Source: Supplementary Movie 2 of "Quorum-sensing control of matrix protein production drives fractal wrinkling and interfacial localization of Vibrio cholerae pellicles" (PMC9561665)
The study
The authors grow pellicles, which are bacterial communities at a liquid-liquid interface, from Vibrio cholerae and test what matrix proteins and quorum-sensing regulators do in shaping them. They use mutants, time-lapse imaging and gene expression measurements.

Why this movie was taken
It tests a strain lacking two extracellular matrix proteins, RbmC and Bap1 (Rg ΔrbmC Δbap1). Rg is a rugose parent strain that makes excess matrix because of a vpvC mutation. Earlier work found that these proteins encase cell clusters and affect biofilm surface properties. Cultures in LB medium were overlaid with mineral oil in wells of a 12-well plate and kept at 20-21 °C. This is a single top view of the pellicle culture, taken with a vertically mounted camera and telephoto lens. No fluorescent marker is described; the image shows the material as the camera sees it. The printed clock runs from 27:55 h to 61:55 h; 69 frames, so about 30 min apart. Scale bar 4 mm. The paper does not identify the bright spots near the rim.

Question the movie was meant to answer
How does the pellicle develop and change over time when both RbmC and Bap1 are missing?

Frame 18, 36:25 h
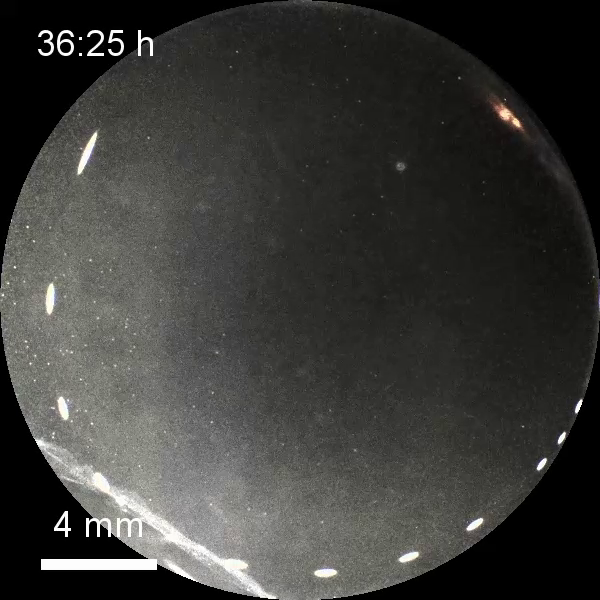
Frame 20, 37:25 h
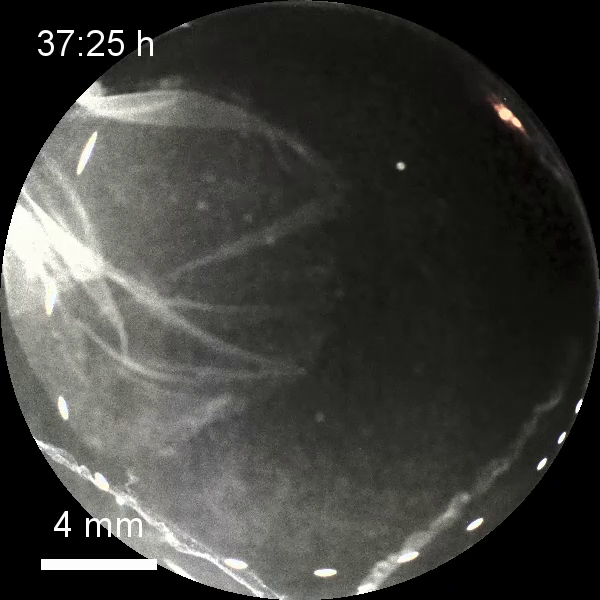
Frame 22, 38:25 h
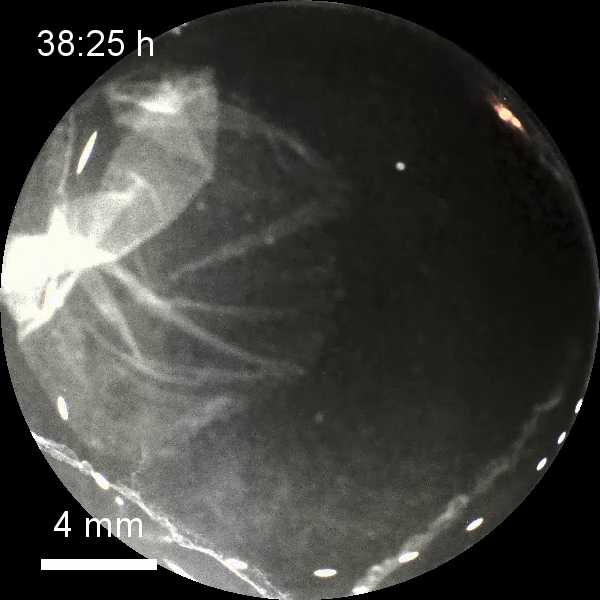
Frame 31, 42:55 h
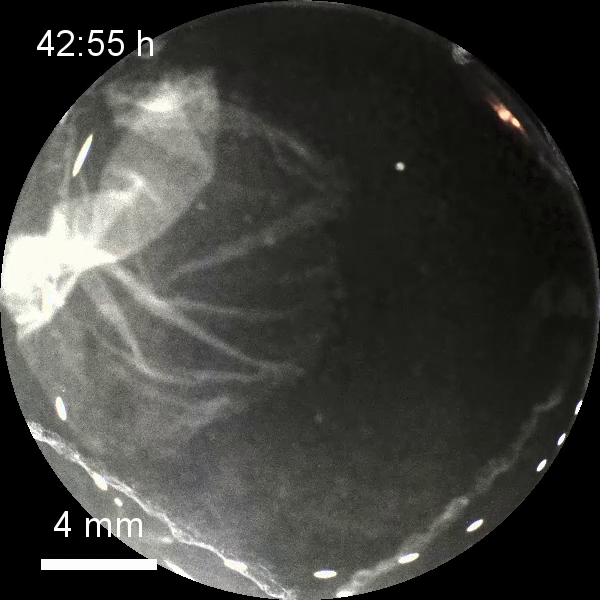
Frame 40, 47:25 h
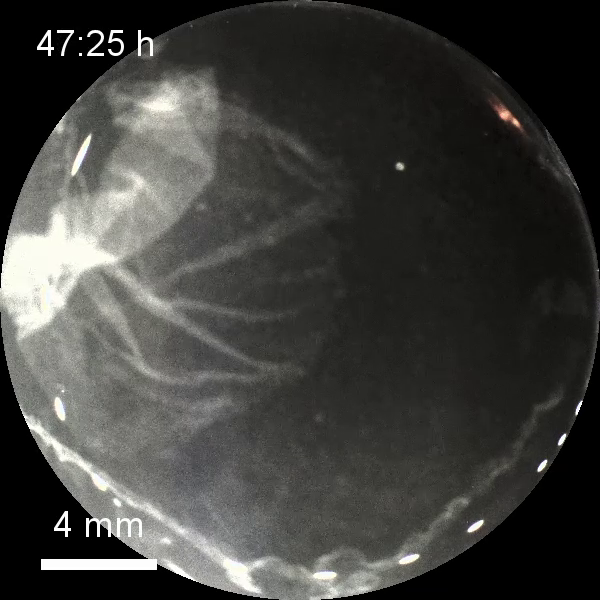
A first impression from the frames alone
The first failed edge is nearly straight, and the same line survives as a cable after the sheet leaves. Seen: the band that appears between frames 17 and 18 is a nearly straight chord about 10 mm long between two points on the wall. By frame 20 the main sheet is gone, but a strip still lies on almost the same line. It stays sharp, becomes straighter and more compact at frame 35, and keeps most of its course until one end curves at frame 51. Known: an edge released from in-plane compression should push outward or ripple, while an edge under tension retracts and straightens between its anchors. Inference: when it failed, the flat film may have been under net tension (contraction, sinking weight or a moving liquid level) rather than near the compressive buckling load assumed for pellicles. The sheet may then have torn along the inner side of this first fold. Flow or a fold forming at an angle could also give a straight line.

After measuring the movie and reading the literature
Straight first failure is not evidence of tension
In one movie of this mutant, the film first failed near the wall along a very straight 10 mm line, but most specks beside it showed no measurable spring-back, and two other strains form nearly straight lines in visibly wrinkled films, so the line alone does not show that the film was stretched.

A bacterial film growing across a well is expected to push against its walls. The reader proposed the opposite for this mutant, that it was stretched when it first failed, because the failed edge is straight. The tests that would decide this, cutting slits, fast frames and a simultaneous side view, cannot be run here. The edge itself is real; the inference from it does not hold.

In one well, the edge is absent at frame 17 and complete at frame 18. It runs 9.8 mm, with a bow of 0.05 mm against 0.87 mm for the rim. A strip stays near that course to frame 50, but becomes wider and slightly less straight at frame 35, against the description. A second near-straight strip appears at lower right at frame 19.

Specks in the film serve as tracers. A stretched sheet released along 10 mm should spring inward. Seventeen specks beside the line moved -0.23 ± 0.15 px inward; added synthetic recoil shows that about 0.5 px (17 µm) would be distinguishable at about 2 SE. This does not cover the last 0.6 mm: the closest specks were lost, and one may have moved 2.8 px inward. Beforehand the speck field expanded in 8 of 8 steps, totalling about 0.4% in x and 0.8% in y, while 4 of 4 fixed spots did not follow. Drift toward the wall is not robust: its direction depends on the frames chosen. A contracting rim or an interface height change could also mimic expansion.

Straightness is a poor sign of tension. In ΔhapR, wrinkles gather into nearly straight lines 13-14 mm long, and luxO D61E makes a 9 mm one. That is 2 of 3 other top-view movies; ΔrbmA shows only curved rim folds. These strains do not peel, so they show what compressed films can do, not what this one did. In the one side-view flask of this mutant, slack folds hang below the interface for hours before collapse and strands are taut only afterwards. Yet the top-view film shows no wrinkle or sag before it fails, which counts against a simple compression story.

The paper attributes detachment to compressive stress; its Fig. 2i,k show the strips and sagging folds without remarking on the line. The nearest earlier paper describes wrinkle-to-fold transitions at linear boundaries under wall compression.

Verdict: a straight first failure is seen; its cause is untested. Compression-driven folding or peeling is most likely (0.65), sinking about a hinge next (0.17), tension less likely (0.12). What is new is small: straightness, expansion and no measurable recoil, in one well.

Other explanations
1. Net in-plane tension at failure (first reader): 0.12. For: straight line; flat film until failure; one speck 16 px from the line paired 2.8 px inward and nearest specks lost. Against: no recoil in 17 specks, expansion beforehand, straight lines in wrinkled films, side-view slack. Weak tension (below about 0.2%, a rough inference from the recoil limit), or tension confined to the last 0.6 mm, is not excluded.
2. Rim film sinking under its own weight about a straight hinge, in-plane stress near zero: 0.17. For: no recoil, no earlier wrinkles; hanging flaps after release in the side view. Against: nothing decisive; can coexist with compression.
3. Flow or another external disturbance: 0.05. No test separates it at 30 min spacing; specks away from the line stayed put between 17 and 18.
4. Optical or display artefact: 0.01. The band crosses fixed reflections, surrounding specks stay put, no frozen frames.
Tension only after release, in the surviving strip, is compatible with all of these: Fig. 2k at 66 h + 2 min shows taut hanging strands.

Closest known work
Nearest: PMC8157956 (passages opened). V. cholerae pellicles confined by the wall are compressed; at higher seeding density primary wrinkles collide and make local wrinkle-to-fold transitions at defined linear boundaries. Same: straight lines under wall compression. Differs: parent strain, no peeling.
PMC9561665 (source, passages and Fig. 2 opened): same strain and event, attributed to compression; does not describe the straight line, strip or tracers.
PMC6453567 (passages opened): V. cholerae films on agar wrinkle then delaminate under growth compression. Differs: solid substrate.
Left as new: only the measured straightness of the first failure, and the speck expansion and absence of measurable recoil, in one well.

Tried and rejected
First ridge fit without background subtraction was contaminated by lamp reflections, rim and text and gave false bows (-0.6 to -1.45 mm); replaced by a check. First outside-segment texture test used only 20 px; redone with 693 px. Brightness outside relative to inside barely changed at frame 18 (1.050 to 1.032), so brightness does not establish that the outer segment is bare. Right-hand fit crashed where no band exists, fixed; from frame 30 it is unreliable as rms rises and other material enters. Drift of film toward the wall, claimed in my first draft, is withdrawn as window-dependent. Searches returned no opened paper with a cut test of stress in pellicles.

